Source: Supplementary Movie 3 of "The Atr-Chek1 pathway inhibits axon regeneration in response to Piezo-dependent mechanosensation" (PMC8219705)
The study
The authors cut axons of sensory neurons in Drosophila larvae with a two-photon laser and test whether the Atr-Chek1 DNA-damage checkpoint pathway affects axon regrowth and recovery of function. Class III da neurons sense gentle touch; their axons enter the ventral nerve cord (VNC) in segment order.

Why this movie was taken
It is part of a behavioural test after VNC injury. The larva is a mus101A mutant (mus101 is the fly TopBP1, a checkpoint complex member), filmed 8 h after injury. The T1 and T2 (thoracic) axon bundles were lesioned in the VNC at 72 h after egg laying. An eyelash touches the injured segments (T1, T2), then the uninjured T3 and A1 (first abdominal). Printed labels give the segments tested and the authors' score: 0 no response, 1 stop or hesitation, 2 recoil or turn, 3 one step back, 4 two or more steps back. No fluorescent marker is described for this assay. Touch strength, frame interval and scale are not given.

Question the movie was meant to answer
How does a mus101A larva respond to touch on injured and uninjured segments 8 h after the lesion?

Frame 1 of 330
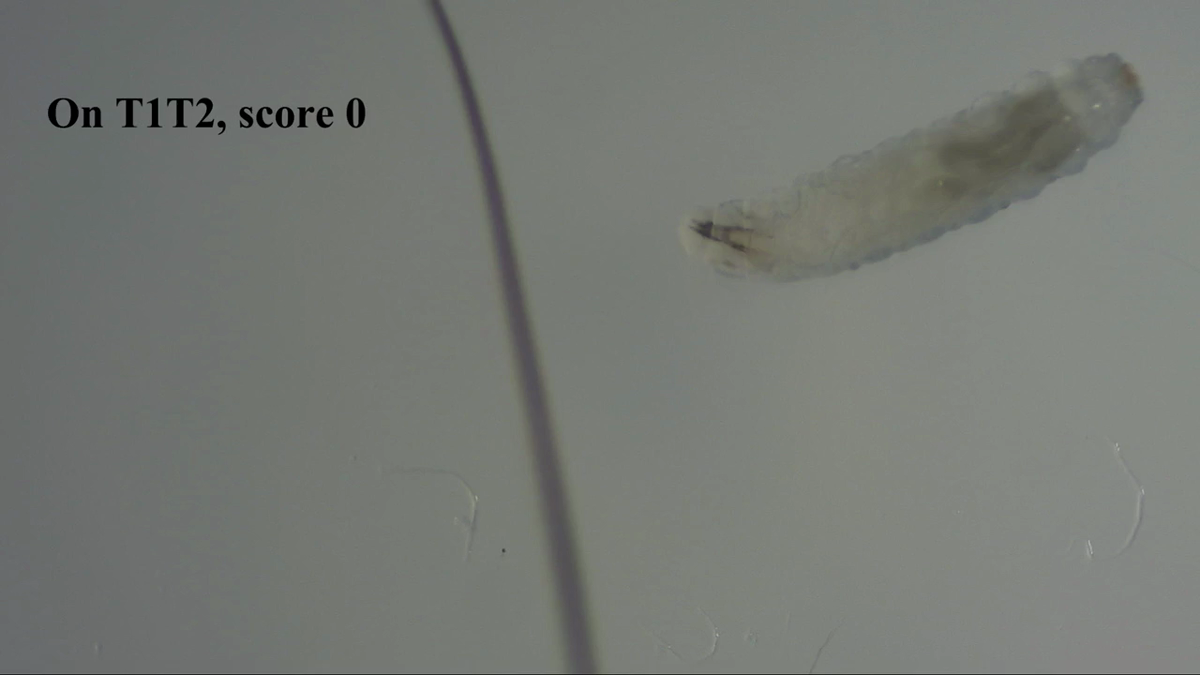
The larva is still untouched, so its gentle-touch circuit has not yet been tested. Class III da neurons spread their dendrites beneath the epidermis of each segment. In other work, touch on the body wall opens mechanosensitive channels such as NompC in these dendrites, and the axons carry spikes into the VNC. Interneurons there recruit motor circuits that halt forward crawling, turn the head or drive backward waves. Because the axons enter in segment order, cutting the T1 and T2 bundles should silence touch from the front of the body while leaving T3 and A1 input, and the shared motor output, usable. The T3 and A1 touches therefore serve as an internal control.

At 8 h, substantial regrowth is unlikely, so this test probably measures the initial deficit rather than any effect of losing mus101 on regeneration; one larva cannot separate the two.

The animal lies extended with a slight bend, its sclerotized mouth hooks and pharyngeal skeleton marking the head and its gut visible through the cuticle. The thoracic segments lie just behind the head, and the eyelash waits ahead of it without contact. The printed score of 0 is thus the authors' verdict on a touch still to come, and one frame cannot show whether the larva is crawling.

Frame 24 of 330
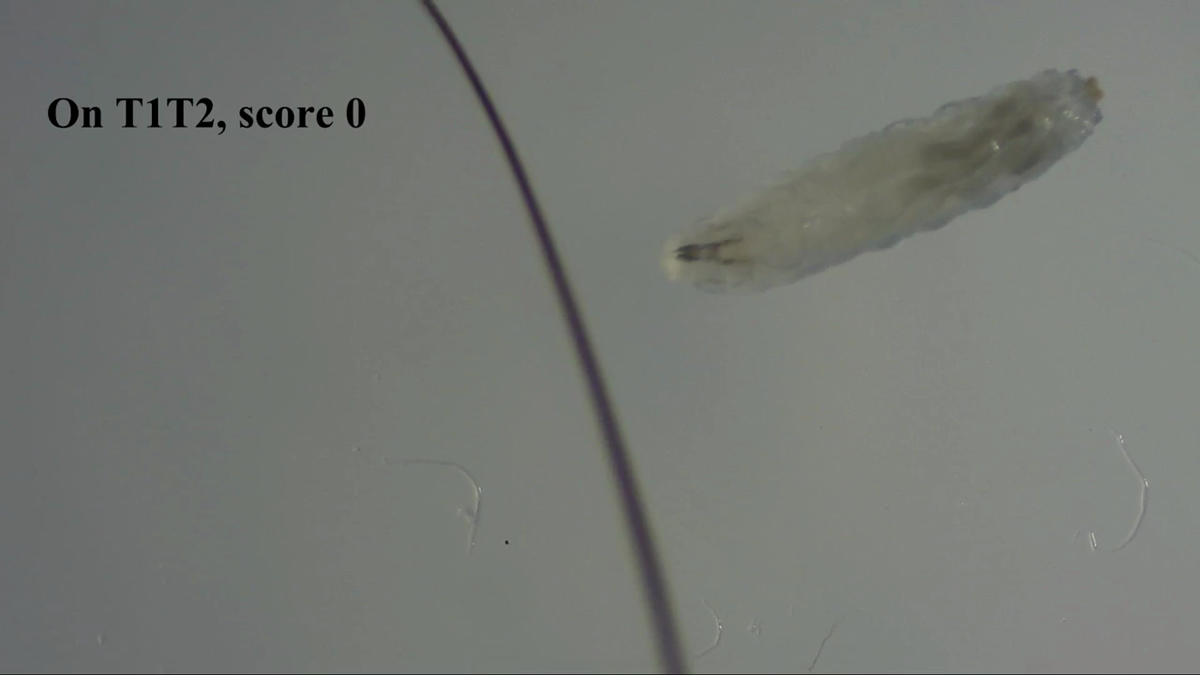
The larva is already striding forward by itself before any touch, so the motor circuits that a touch would have to interrupt are working. The tail draws in toward the head by nearly a tenth of a body length within the first eight frames or so, then holds still. While it holds, glints on the cuticle shift from the rear toward the thorax, as if segments deform in turn. In other work, forward movement is driven by contraction waves that travel from tail to head (PMC3156121), so this is probably one wave passing along the body. The mouth hooks push out once early, pull back inside the head while the tail is still, and the head is reaching forward again by the end, angled slightly to one side. Net progress of the head is small because only part of a stride fits in this stretch.

The eyelash comes into sharper focus but remains ahead of the head without contact, so T1/T2 sensation is still untested. The tail's standstill of well over a dozen frames is a useful baseline: a pause of that length is part of normal crawling and does not by itself mean a touch response.

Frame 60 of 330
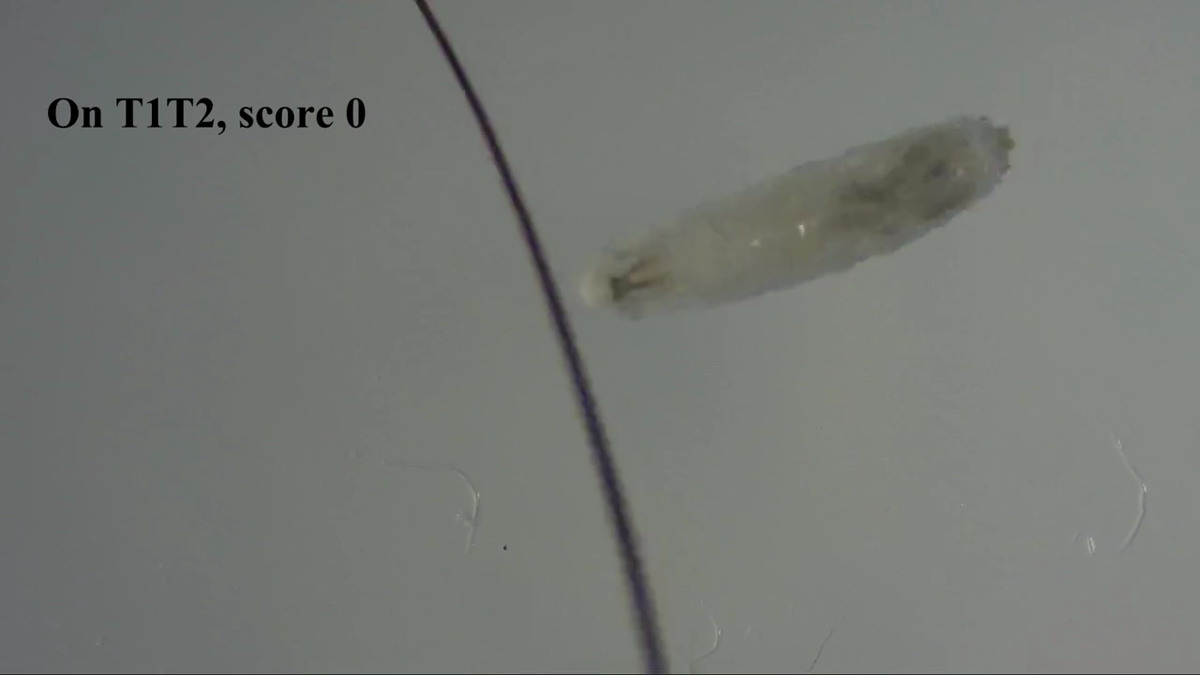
The larva crawls forward by about one stride: the tail advances by roughly a fifth of a body length at a fairly steady rate until shortly after frame 50, then stops. Central motor circuits and body-wall muscle therefore function despite the VNC lesion. The mouth hooks reach out and pull back about three times during this single tail advance, so they are cycling faster than the body wave; besides gripping, they are probably probing the substrate.

The head gains most of its ground early. It then stays just short of the eyelash while the tail catches up, leaving the animal slightly shorter. Late on, the hooks reach close enough to graze the hair, and a small gap reopens as they retract. Glints then start forward along the cuticle with both ends still, as in the stride before, so the next contraction wave is probably on its way.

Even if contact occurred, it was at the very front, where head sense organs outside the cut T1/T2 bundles could respond. The pause fits the standstill phase of a stride, though weak sensing of the obstacle is possible. No turn or backward step appears, but a clear T1/T2 touch has not yet been seen.

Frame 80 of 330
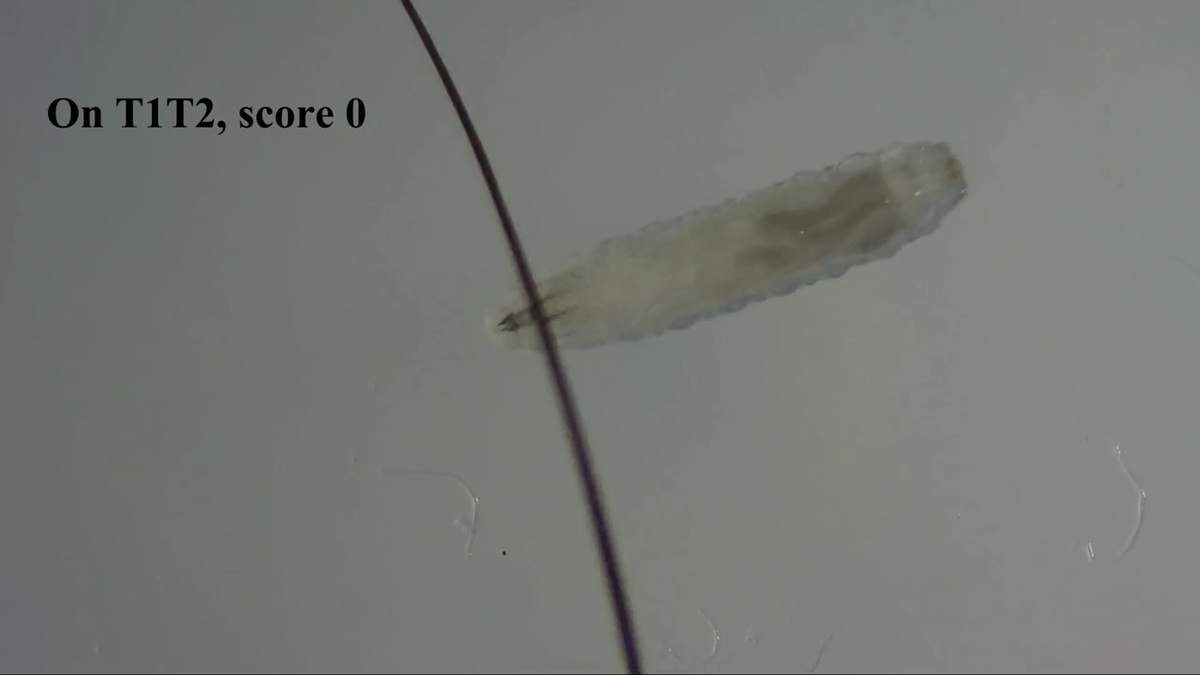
The larva keeps crawling as the eyelash crosses over its front end, so whatever touch input arrives is not enough to interrupt forward locomotion. At first head and tail barely advance while the head tip meets the hair. The head then slides quickly beneath it, and two reach-and-retract cycles of the mouth hooks carry it further. The tail follows by less, so the body lengthens as the front stretches ahead.

By the end the hair lies over the pharyngeal skeleton, probably at T1 or its border with T2. No stop, turn or backward step follows this crossing, which fits the printed score of 0 and the expected loss of T1/T2 input to the VNC. The earlier pause now looks more like a lull between strides than the start of avoidance, although weak sensing by the head remains possible.

The hair does not visibly dent the cuticle, so a very light touch could also explain the missing response; T3 and A1 will test that.

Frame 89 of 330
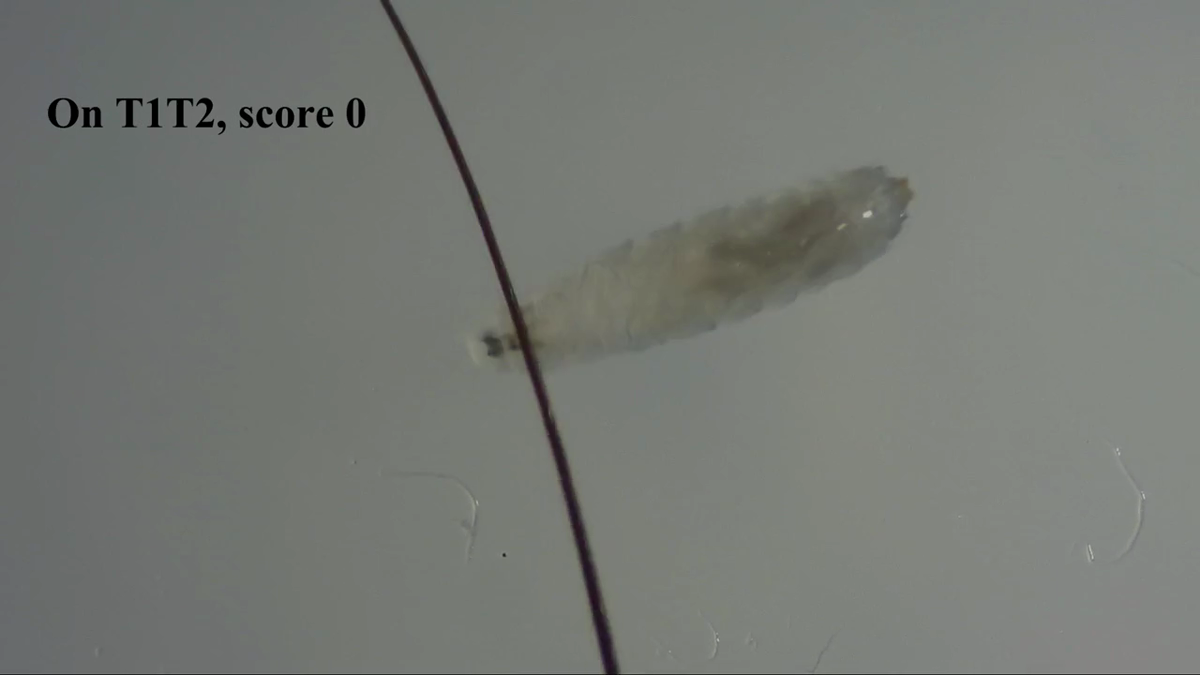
The larva goes through another part of its forward stride with the eyelash still across its front end, so touch here does not visibly switch its motor program from forward crawling to retreat. The head and mouth hooks first push ahead beneath the hair and then hold. The tail advances further, especially late, so the body shortens and its surface wrinkles. The hooks finally draw back slightly inside the head, as they do in the gripping cycle; a brief hesitation cannot be excluded, but the advancing tail argues against recoil.

The hair sharpens early to about the same focus as the larva and stays over the pharyngeal skeleton, probably at T1. That makes real contact more likely than before, although no clear dent shows the force. The lack of turning or backing fits lost T1/T2 class III input to the VNC, but it does not show that those neurons are silent: they may still fire, with their cut axons failing to pass the signal on.

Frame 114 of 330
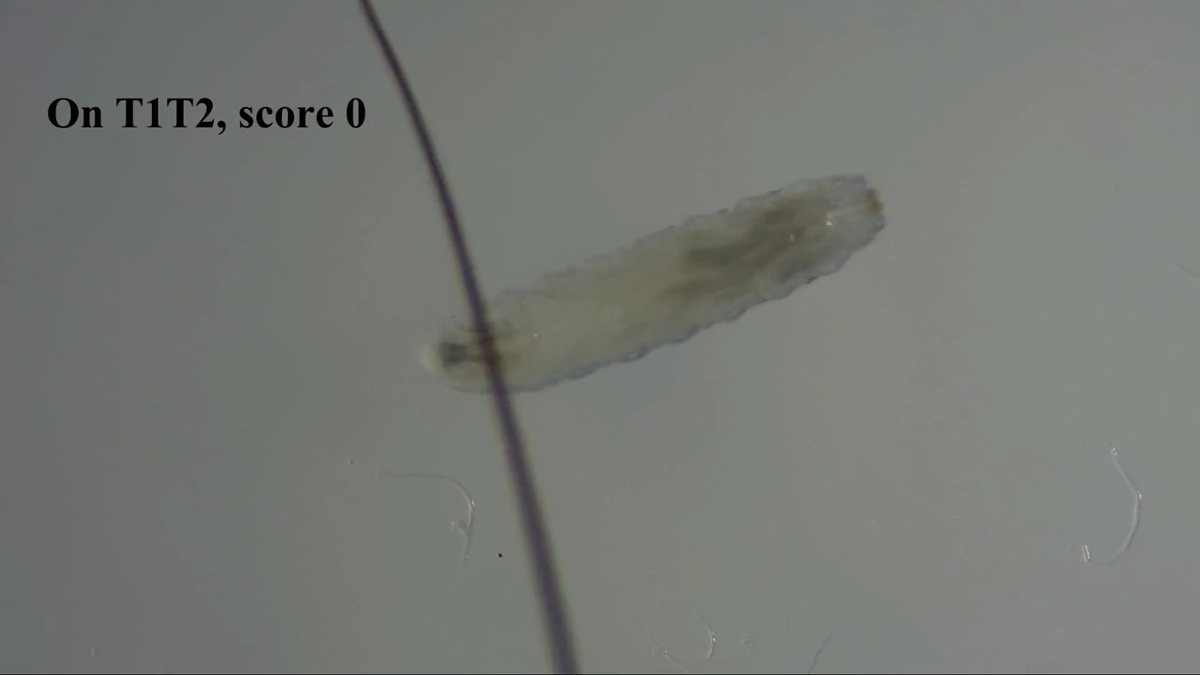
The larva sends another contraction wave forward beneath the eyelash, the clearest sign so far that touch near T1/T2 does not interrupt crawling. The mouth hooks first draw back into the head, and the front shortens slightly. Meanwhile the tail holds still for about twenty frames and glints on the cuticle shift from the rear toward the thorax. This could pass for hesitation, but the tail stood still almost as long, about eighteen frames, in the stride made before any touch. The halt is therefore probably the normal middle of a stride, in keeping with the authors' score of 0; a very brief added pause cannot be excluded. The head then extends past its earlier position, pauses, and the tail advances again without ever having moved backward.

The hair is in its sharpest focus, level with the larva, at about a tenth of the body length behind the head tip while the wave runs, so real contact with T1/T2 is most plausible here. It then blurs strongly as the head reaches, so it is being lifted, and returns softer. The tail's late advance is therefore weaker evidence of unresponsiveness. Failed class III transmission into the VNC is the likely explanation, though mutant effects or light touch are not excluded without T3 and A1.

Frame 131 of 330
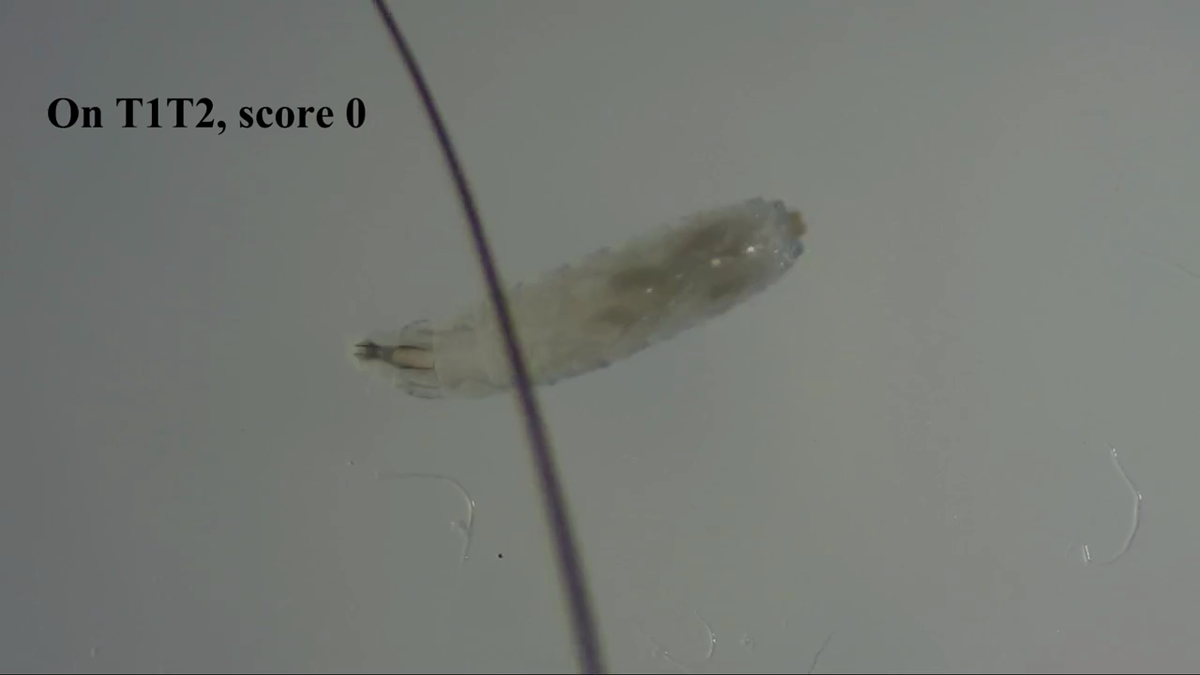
The larva keeps crawling forward, with no sign that the T1/T2 touch has left a delayed avoidance response. The head extends quickly first, then the mouth hooks draw back and the front broadens while the tail keeps advancing, and finally the hooks reach out again. The tail covers about as much ground as the head and never reverses, so the retraction is best read as the gripping phase. The gut contents shift forward late as the rear shortens, probably because a new contraction wave is starting there.

The body slides under a nearly stationary hair, which now lies well behind the pharyngeal skeleton, probably over T3 or A1 despite the T1/T2 label. Those segments keep their VNC input, so the absence of any halt there suggests that the hair is lifted clear or barely touching. This stretch therefore shows intact locomotion but adds little evidence for lost T1/T2 sensation; a clear T3/A1 touch is still needed.

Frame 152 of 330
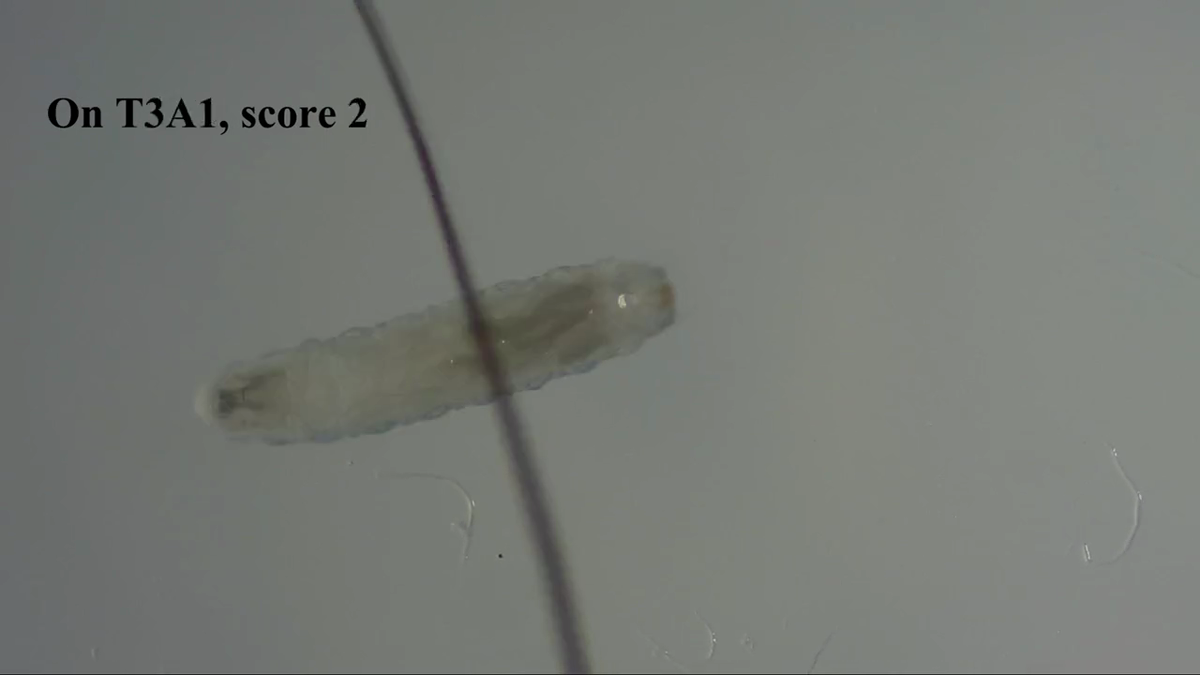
A forward contraction wave probably runs through the larva while both ends hold still, supporting the earlier guess that one was starting at the rear. A glint on the cuticle shifts steadily from the tail region to just behind the head, as if the segments deform in turn. The mouth hooks then draw in and the front rounds up. In other work, the tail and gut move first in a stride and the head is released last, so this standstill fits mid-stride better than a touch-evoked stop, although hesitation is not excluded.

The larva then appears about a third of a body length further on, just as the label changes to T3/A1, score 2. So abrupt a jump probably marks a cut, not a fast stride. The eyelash, now blurred, lies over the mid-abdomen, behind T3/A1, and the body is nearly straight. No recoil or turn is visible yet, so the control touch remains to be seen.

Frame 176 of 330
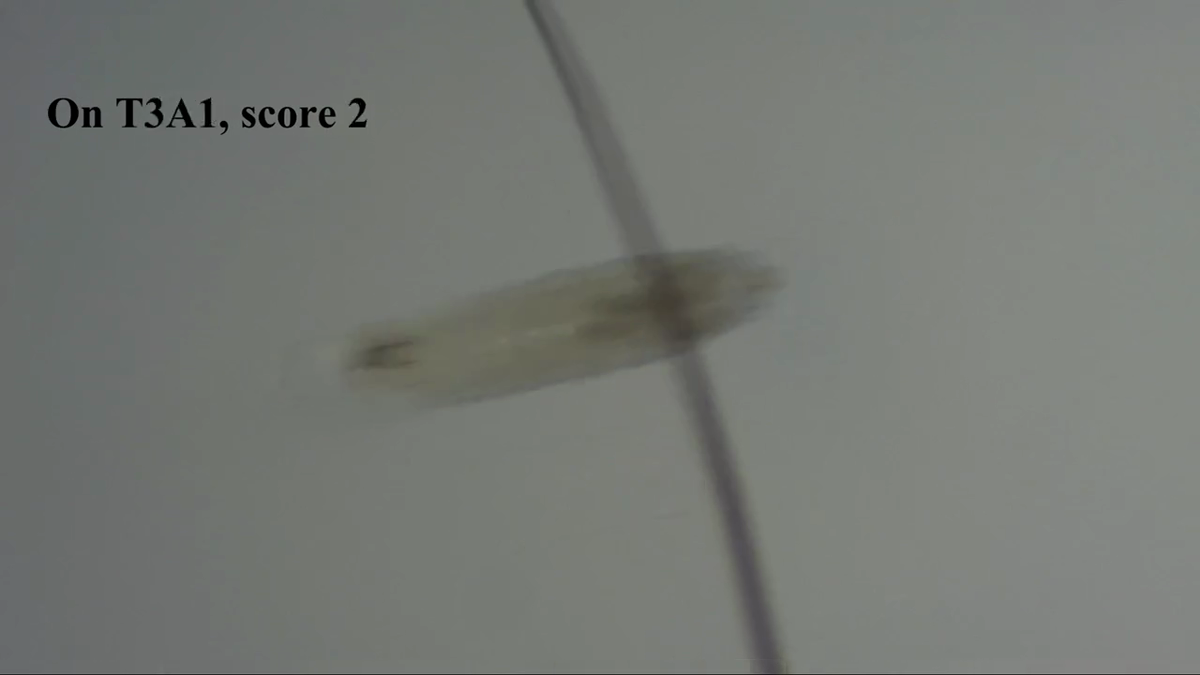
The larva completes one more forward stride, and nothing yet counts as a response to T3/A1 touch. The tail advances first. The mouth hooks then thrust out of the head and briefly hold there as the tail slows. This tail-then-head order supports the earlier reading of a forward wave passing through mid-stride, and it shows the motor program still running as the control test begins.

The larva then seems to slide tail-first, but this is not recoil: debris on the substrate shifts the same way and the whole body blurs together, so the dish is probably being moved. The hooks draw partly back and the body shortens slightly, which fits the gripping phase, although blur makes later shortening uncertain.

The eyelash is sharp for a time but lies over the posterior abdomen, well behind T3/A1. Any contact there would excite other segments' neurons, so the uninjured T3/A1 input remains untested and the printed score of 2 is still unsupported.

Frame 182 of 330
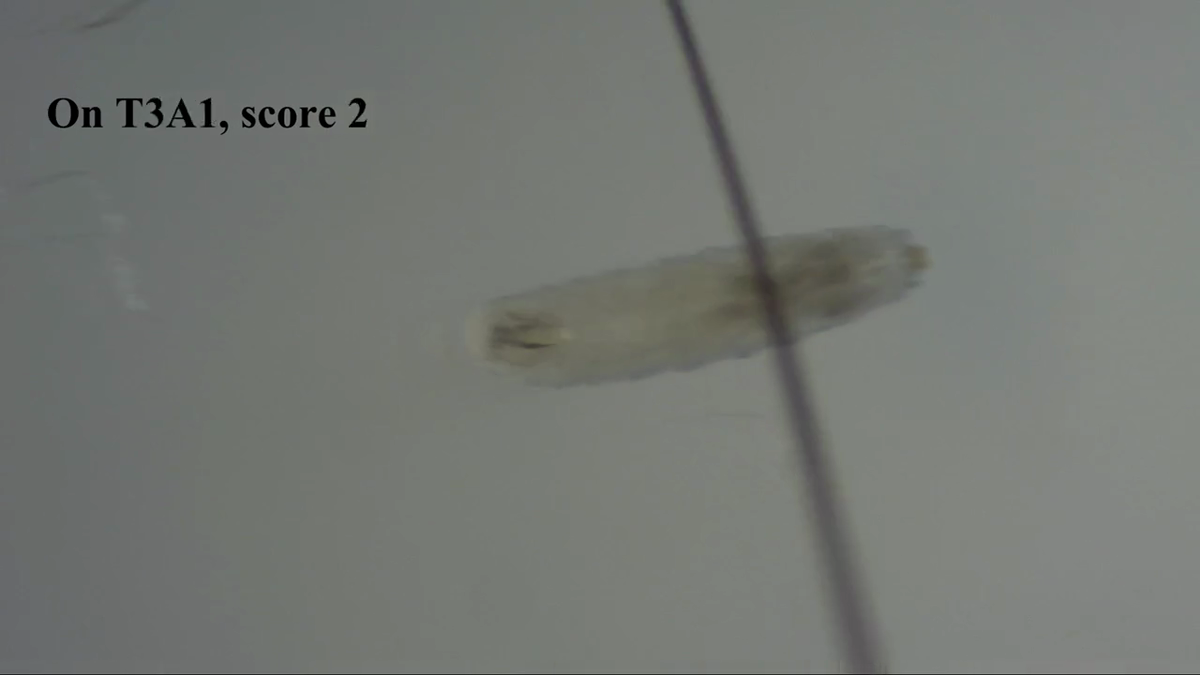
The larva barely crawls in this short interval. Its whole body again seems to move tail-first, but debris on the substrate shifts the same way by about the same distance, so head and tail both hold their place on the dish. A real recoil or backward step would shorten the body or carry it past the debris, and neither is seen. Because the eyelash shifts too, though somewhat less, a moving camera view now fits at least as well as the moving dish I suggested earlier.

The mouth hooks stay near the head tip and body length is nearly constant, so no new stride is evident. This brief stillness is probably a lull in the forward motor cycle. Touch-evoked hesitation remains possible, but blur hides small muscle contractions.

The hair still crosses the posterior abdomen. Any contact there would reach the VNC through intact axons behind A1, so it does not test T3/A1, and the score of 2 still has no visible response behind it.

